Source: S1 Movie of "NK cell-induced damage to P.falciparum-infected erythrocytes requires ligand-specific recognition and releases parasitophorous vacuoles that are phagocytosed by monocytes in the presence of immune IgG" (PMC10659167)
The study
The authors mix primary human natural killer (NK) cells with human red blood cells infected with the malaria parasite Plasmodium falciparum (iRBC), in the presence of antibody that coats red cells, and ask how NK cells recognise iRBC and what becomes of the red cell and the parasite inside it.

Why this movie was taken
Bulk flow cytometry could not follow single cells over time, so live confocal imaging was used. NK cells are stained with eFluor 450 (blue) and iRBC with eFluor 670 (red), at about 3 iRBC per NK cell, with 2 µg/ml rabbit anti-red-cell IgG. Propidium iodide (PI) is in the medium; it stains DNA in cells that have lost nuclear membrane integrity and is used to report parasite damage. The PI colour is not stated; it is probably yellow. Colours appear overlaid on a transmitted-light image. Single panel, one frame per minute at 37°C; printed clock 0 to 11 min. No scale bar is visible in the frames supplied.

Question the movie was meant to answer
How do the NK cells and iRBC behave towards each other over time, and does the red-cell or PI signal change, and if so where and when?

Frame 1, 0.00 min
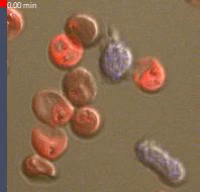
Two motile NK cells share the field with red cells, most of them carrying parasites, and at the start no killing is visible. A red cell has no nucleus, so inside an infected one the DNA belongs to *P. falciparum*. PI must cross the host membrane, the vacuole membrane and the parasite's own membranes to reach it. eFluor 670 reacts with protein amines, so a sudden loss would report that the red cell has leaked its contents. In other work, NK cells bind IgG on a target through CD16, which signals through ITAM adaptors to tighten adhesion and release perforin and granzymes at the synapse. The experiment asks whether that lyses the red cell, and whether the parasite is damaged too.

Both NK cells are polarised: one tapers into a tail, probably a uropod, and the other is elongated as if crawling. The tailed cell lies beside a lone, strongly labelled iRBC, but has not clearly formed a synapse. The other red cells lie mostly in a chain, perhaps held together by the bivalent IgG. Several contain granular parasites with dark spots, probably haemozoin. eFluor 670 is uneven between and within cells, so each must be compared with itself over time. No distinct PI signal appears inside any iRBC.

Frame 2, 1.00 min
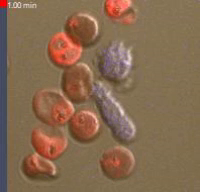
The elongated NK cell has reached the red-cell chain, and its narrow tip now touches a weakly labelled red cell there. That red cell carries one compact, brighter eFluor 670 spot like those over the parasites of its neighbours, so it is probably infected. The NK cell covered a little over two red-cell diameters in a minute, roughly 15 µm if a red cell is about 7 µm across. In other work, human NK cells in directed migration average about 3 µm/min over long tracks (PMC4170134), so crawling alone is doubtful and flow probably helped; some unattached red cells also changed position while the chain barely moved. If the tip meets IgG, CD16 could begin to signal, but a narrow touch is not yet a synapse.

The other NK cell has lost its tail, raised ruffles or spikes and spread a thin veil on the side facing its neighbour, so its actin cortex is probably reorganising as it probes or repolarises. The lone iRBC beside it has gone from that spot, arguing against firm adhesion. A similar, strongly labelled iRBC at the edge of the field may be the same cell, but one frame per minute cannot prove it.

The contacted red cell keeps its shape and eFluor 670, and no iRBC shows distinct PI.

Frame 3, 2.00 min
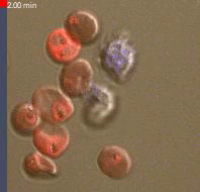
The NK cell touching the chain has stopped crawling and drawn its body up behind the contact, so a passing touch is becoming a sustained attachment. It held the same weakly labelled red cell while shortening from a long rod to a compact, rounded body, and its contact now looks somewhat broader. In other work, CD16 and integrin signalling halts NK cells and rounds them up on a target; that probably applies here, though a synapse is unproven. Its eFluor 450 persists mainly beside the contact, probably because the rounded rear has risen out of the confocal plane, so this is not evidence of dye loss or granule polarisation.

The other NK cell has withdrawn its veil, tapered toward its neighbour and kept its spikes at the opposite end, still without a target. A round iRBC left the chain's NK-facing side and a similar one now sits on the far side, so some red-cell links are loose.

The held red cell keeps its shape and eFluor 670, without distinct PI: attachment precedes any visible damage.

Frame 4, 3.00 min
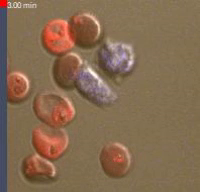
The attached NK cell is pressing into its red cell and spreading over its edge, so the contact has become broad, and the red cell's eFluor 670 has begun to fall. The NK cell has lengthened again, its front overlapping the red cell, which has shifted about a third of a diameter away and parted from the lower chain. The strongly labelled iRBC on its far side gave way by a similar distance while the lower chain barely moved, so actin-driven pushing by the NK cell is likely, although the small round iRBC drifted off the same way and flow may have helped. The earlier rounding was therefore a transient contraction rather than a settled arrest, and eFluor 450 again fills the cell, as expected if its rear had left the focal plane.

The exposed part of the held cell carries about half of the eFluor 670 it showed a minute ago, or less, while the weakly labelled red cell nearby is unchanged; its compact brighter spot, probably a parasite, is no longer resolved. Early leakage would do this, but the cell has also shifted and may have rolled or tilted out of the confocal plane, so lysis is unproven.

The second NK cell has rounded and lost most of its spikes, still without a clear target. The held cell keeps its outline and no distinct PI appears.

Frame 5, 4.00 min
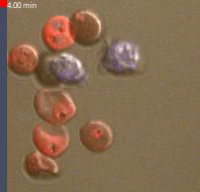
The attached NK cell has climbed onto its red cell, so engagement has gone from edge contact to covering roughly half the target, and the exposed half has lost almost all its eFluor 670. The NK cell's body shortened again as it advanced about one red-cell diameter, while the red cell gave way by about half a diameter. The NK cell is therefore both pushing and spreading over it, probably by actin-driven protrusion along the IgG-coated surface. The lower chain again stayed nearly still, so bulk flow is a poor explanation.

The target's eFluor 670 is now little above that of an unlabelled shadow, continuing the fall of the previous minute, whereas the weakly labelled red cell nearby is unchanged. Leakage of labelled protein through a breached membrane would do this. However, the target still looks dark and thick, whereas lysed red cells in other recordings from this study became pale shells with a faint eFluor 670 rim. Tilting or displacement from the confocal plane therefore remains a real alternative, and lysis is unproven.

The drifting round iRBC now abuts the target's far side. The second NK cell has moved slightly away, with thin protrusions but no target. No distinct PI appears.

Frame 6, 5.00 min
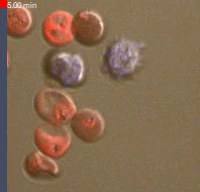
The attached NK cell has stopped advancing and changed shape over its target, while the target's exposed part is no longer recognisable. The NK cell's centre barely moved, but it drew in its trailing tip and became two-lobed with a cleft, as strong cortical actomyosin contraction or folding around the red cell could produce. Only a dark band without eFluor 670 and a faint ragged fringe remain beside it. The target may lie beneath the NK cell or out of the confocal plane, may have been lysed into a pale ghost, or may have slipped away; lysis fits the fall in its eFluor 670 over the last two minutes, but overlap and defocus prevent a verdict. The neighbouring chain iRBC has lost its flattened NK-facing edge, so pressure there has probably eased.

The round iRBC has left the target's side and is probably the similar cell now farther along the field edge, showing no firm link. The small-parasite iRBC has drifted against the lower chain. The second NK cell bristles all around, still without a target. No distinct PI appears, so parasite damage remains unseen.

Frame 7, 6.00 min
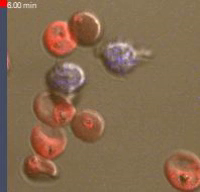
The first NK cell has moved about a quarter of its length toward the nearest iRBC of the lower chain, and a dark body with a pale edge now bridges the two. Its cleft has closed, so the two-lobed shape was transient. The bridging body carries neither eFluor 450 nor eFluor 670. It could be a thin, out-of-focus protrusion with which the NK cell probes a second IgG-coated target, or the first target, emptied or lifted out of the confocal plane and carried along. It overlies the iRBC's shoulder and dims its label there, so a true indentation cannot be claimed. The iRBC still holds eFluor 670 around its parasite, so contact has not yet caused visible leakage.

Unless the bridging body is the first target, that cell has not reappeared, and no dye-rimmed ghost lies where the NK cell withdrew. Lysis, concealment beneath the NK cell and drift all remain possible. The strongly labelled iRBC above shifted the same way, so tethering or flow may have helped the NK cell move.

The second NK cell has replaced most of its bristles with one thick process, probably a uropod, opposite a faint veil facing the upper red-cell pair. It may be repolarising to crawl toward them. No distinct PI appears.

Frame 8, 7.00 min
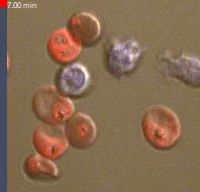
The first NK cell has eased its contact with the lower iRBC: the dark bridging body is gone, and the NK cell has rounded into a smooth, compact sphere and shifted sideways, probably through cortical actomyosin contraction. The iRBC's shoulder is uncovered again with a rounded outline and its label restored, so the change there was probably mostly cover or shading rather than lasting damage. It keeps eFluor 670 around its parasite; brief contact left no visible leak. The NK cell still sits close to its edge and now also abuts the strongly labelled iRBC above, which has moved down to it.

The NK cell is now about the size of a red cell, so an intact first target lying flat beneath it should show at its edges; a collapsed ghost, a cell out of the confocal plane or drift remains possible.

The second NK cell has replaced its thick process with ruffles without approaching the upper pair, so that process was probably not a stable uropod. A third, elongated NK cell with ragged protrusions has entered, and the lone iRBC has drifted over a diameter inward. No iRBC shows distinct PI.

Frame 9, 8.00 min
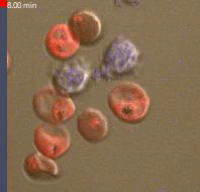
The first NK cell has recovered from its contraction and is probing again: within a minute its smooth surface has become rough and spiky, so the rounding was probably a reversible actomyosin squeeze rather than a dying cell. It hardly moved and still presses close to the lower iRBC's shoulder, suggesting adhesion without advance. That iRBC keeps its eFluor 670 around the parasite, so about two minutes of intermittent contact have not visibly breached it.

The second NK cell has smoothed its ruffles and sent out a thick, granular process containing eFluor 450, nearly reaching the first NK cell. Its body barely shifted, so a pseudopod and a trailing uropod remain equally possible. The lone iRBC has moved about one diameter to just beneath it, with a gap. Red cells cannot crawl, so drift brought it there, and the small-parasite iRBC has drifted off the lower chain.

The third NK cell has left its position; a fragment at the field's edge may be it. No iRBC shows distinct PI.

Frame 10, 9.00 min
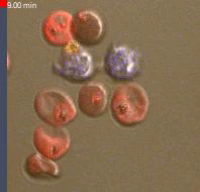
A PI-positive body has appeared on the first NK cell, the first sign of parasite damage. It is compact, granular and a little under half the NK cell's width, sitting where the NK cell meets the upper pair. Both red cells there keep their outline and eFluor 670, and the strongly labelled one still shows its two parasites. The body is therefore probably the parasite of the vanished first target, stripped of its host cell and stuck to the NK cell. That favours lysis over drift, but its origin was not seen. PI may have just entered, or the body may have just turned into focus. The NK cell's own nucleus excludes PI, arguing against its death.

That NK cell has left the lower iRBC, moved about half its diameter toward the upper pair and kept a short side process. The lower iRBC retains eFluor 670, so its contact was non-lytic so far.

The second NK cell has withdrawn its process and now lies almost against the lone iRBC, which has rotated but not visibly leaked.

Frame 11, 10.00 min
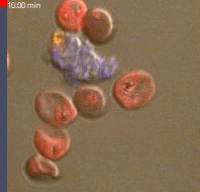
The PI-positive parasite body travels with the NK cells rather than with the upper red-cell pair, which strengthens the reading that it is a remnant stuck to the first NK cell. It moved sideways by about its own width while the pair swung the other way, and both red cells kept their outlines and eFluor 670. The body looks slightly more compact, but its total PI signal is about the same as a minute ago, so DNA staining has not clearly increased; a small rotation or refocusing is enough to explain the change. A faint warm tint beside it might be eFluor 670 from the lost host, but overlap leaves this uncertain.

The two NK cells have probably met and spread against each other: one ragged, elongated eFluor 450-positive mass, roughly large enough for both, replaces the two separate bodies. No boundary is resolved, so fusion cannot be inferred. Its ruffles suggest active actin remodelling, and no NK nucleus takes up PI.

The lone iRBC rotated and shifted beside the mass's tip without visible leakage. The small-parasite iRBC drifted back against the lower chain, also intact.

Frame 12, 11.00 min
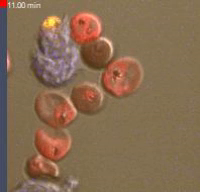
The PI-positive parasite body is still carried by the NK cells and has now brightened sharply, with about three times the PI signal of a minute ago, as if more PI is binding exposed parasite DNA. It moved about its own width with the tip of the NK mass, away from the red cells, so it is firmly attached. It also looks broader, so condensation is unlikely; turning into focus could account for part of the rise.

The mass has drawn back from the lone iRBC and regrouped into two lobes with a notch between them, favouring two closely apposed NK cells, though the boundary is unclear. Neither lobe shows nuclear PI.

The upper pair has swung round beside the mass, and the lone iRBC now touches its weakly labelled member. That cell's parasite spot has faded, probably by rotation, since its outline and dark interior persist. Another NK cell, perhaps the third, has reached the lower chain's end.

Over 11 minutes, one engaged red cell lost eFluor 670 signal from 3 to 4 minutes and was unrecognisable by 5, and PI appeared at 9, consistent with host lysis preceding parasite damage; other iRBC survived contact.

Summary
NK cells search by crawling. In other work, their CD16 receptor binds IgG on a target and triggers adhesion and release of perforin and granzymes. Here, one NK cell reached a weakly labelled, probably infected red cell by 1 min, held it at 2 min, pressed into it at 3 min and covered about half of it at 4 min. The target's exposed part lost about half its eFluor 670 signal or more by 3 min and nearly all by 4 min, while a similar neighbour did not change. By 5 min the target was no longer recognisable; lysis is likely, but overlap, defocus or drift could also explain it. The NK cell then lay against a lower iRBC from 6 to 8 min without visible leakage. A PI-positive body, probably a damaged parasite, appeared on this NK cell at 9 min, was little changed at 10 min, was about three times brighter at 11 min, and moved with the NK cells. The second NK cell changed shape repeatedly without clearly engaging a red cell, and by 10 min had probably joined the first. Neither NK nucleus visibly took up PI.

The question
The movie answers partly. NK cells contact red cells intermittently: one contact became broad (3 to 4 min) and its target lost signal and vanished (3 to 5 min), while another left its iRBC intact (6 to 9 min). The eFluor 670 fall in the first target is real in the images, but it cannot be called leakage with certainty, because the cell was faint, was being moved, and then became hidden. It also stayed dark at 4 min instead of turning into a pale, dye-rimmed shell like the lysed red cells in other recordings from this study. Uncontacted red cells showed no sustained loss. PI did change: no distinct signal through 8 min, then one compact body on the NK cell from 9 to 11 min. This fits host lysis followed by parasite damage, an order seen in one iRBC in another recording of the study, where an abrupt dye drop preceded PI. Here the body's origin was not seen, and one event without an antibody-free control cannot show that IgG caused it.

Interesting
1. The PI-positive body stayed with the NK cells as neighbouring red cells moved apart (9 to 11 min). NK cells may retain parasite remnants by adhesion, or partly engulf them. Attachment is fairly certain; its nature is not. In another recording of the study, a small body outside any intact red cell turned PI-positive while touching an NK cell, was carried briefly and was then left behind, which favours reversible adhesion. Three-dimensional imaging with parasite-surface and NK-membrane markers would test this.

2. The lower iRBC was contacted at 6 to 8 min, partly covered at 6 min, and kept its dye. Brief contact may fall below the threshold for degranulation, or the NK cell may have been less able to respond a second time: in other work, activated NK cells shed CD16, which lowers perforin release on repeat CD16 stimulation and helps them detach (PMC6122987). Survival during the movie is clear; the cause is a guess. Imaging calcium, surface CD107a and CD16 at faster intervals, with graded IgG, would separate these.

3. The two NK cells gathered into one mass around the time PI appeared (10 to 11 min). Killing might attract or hold neighbours, through chemokines or shared debris, but a chance meeting is equally possible; confidence is low. Tracking many NK cells around lytic and non-lytic contacts, with chemokine receptors blocked, would test it.

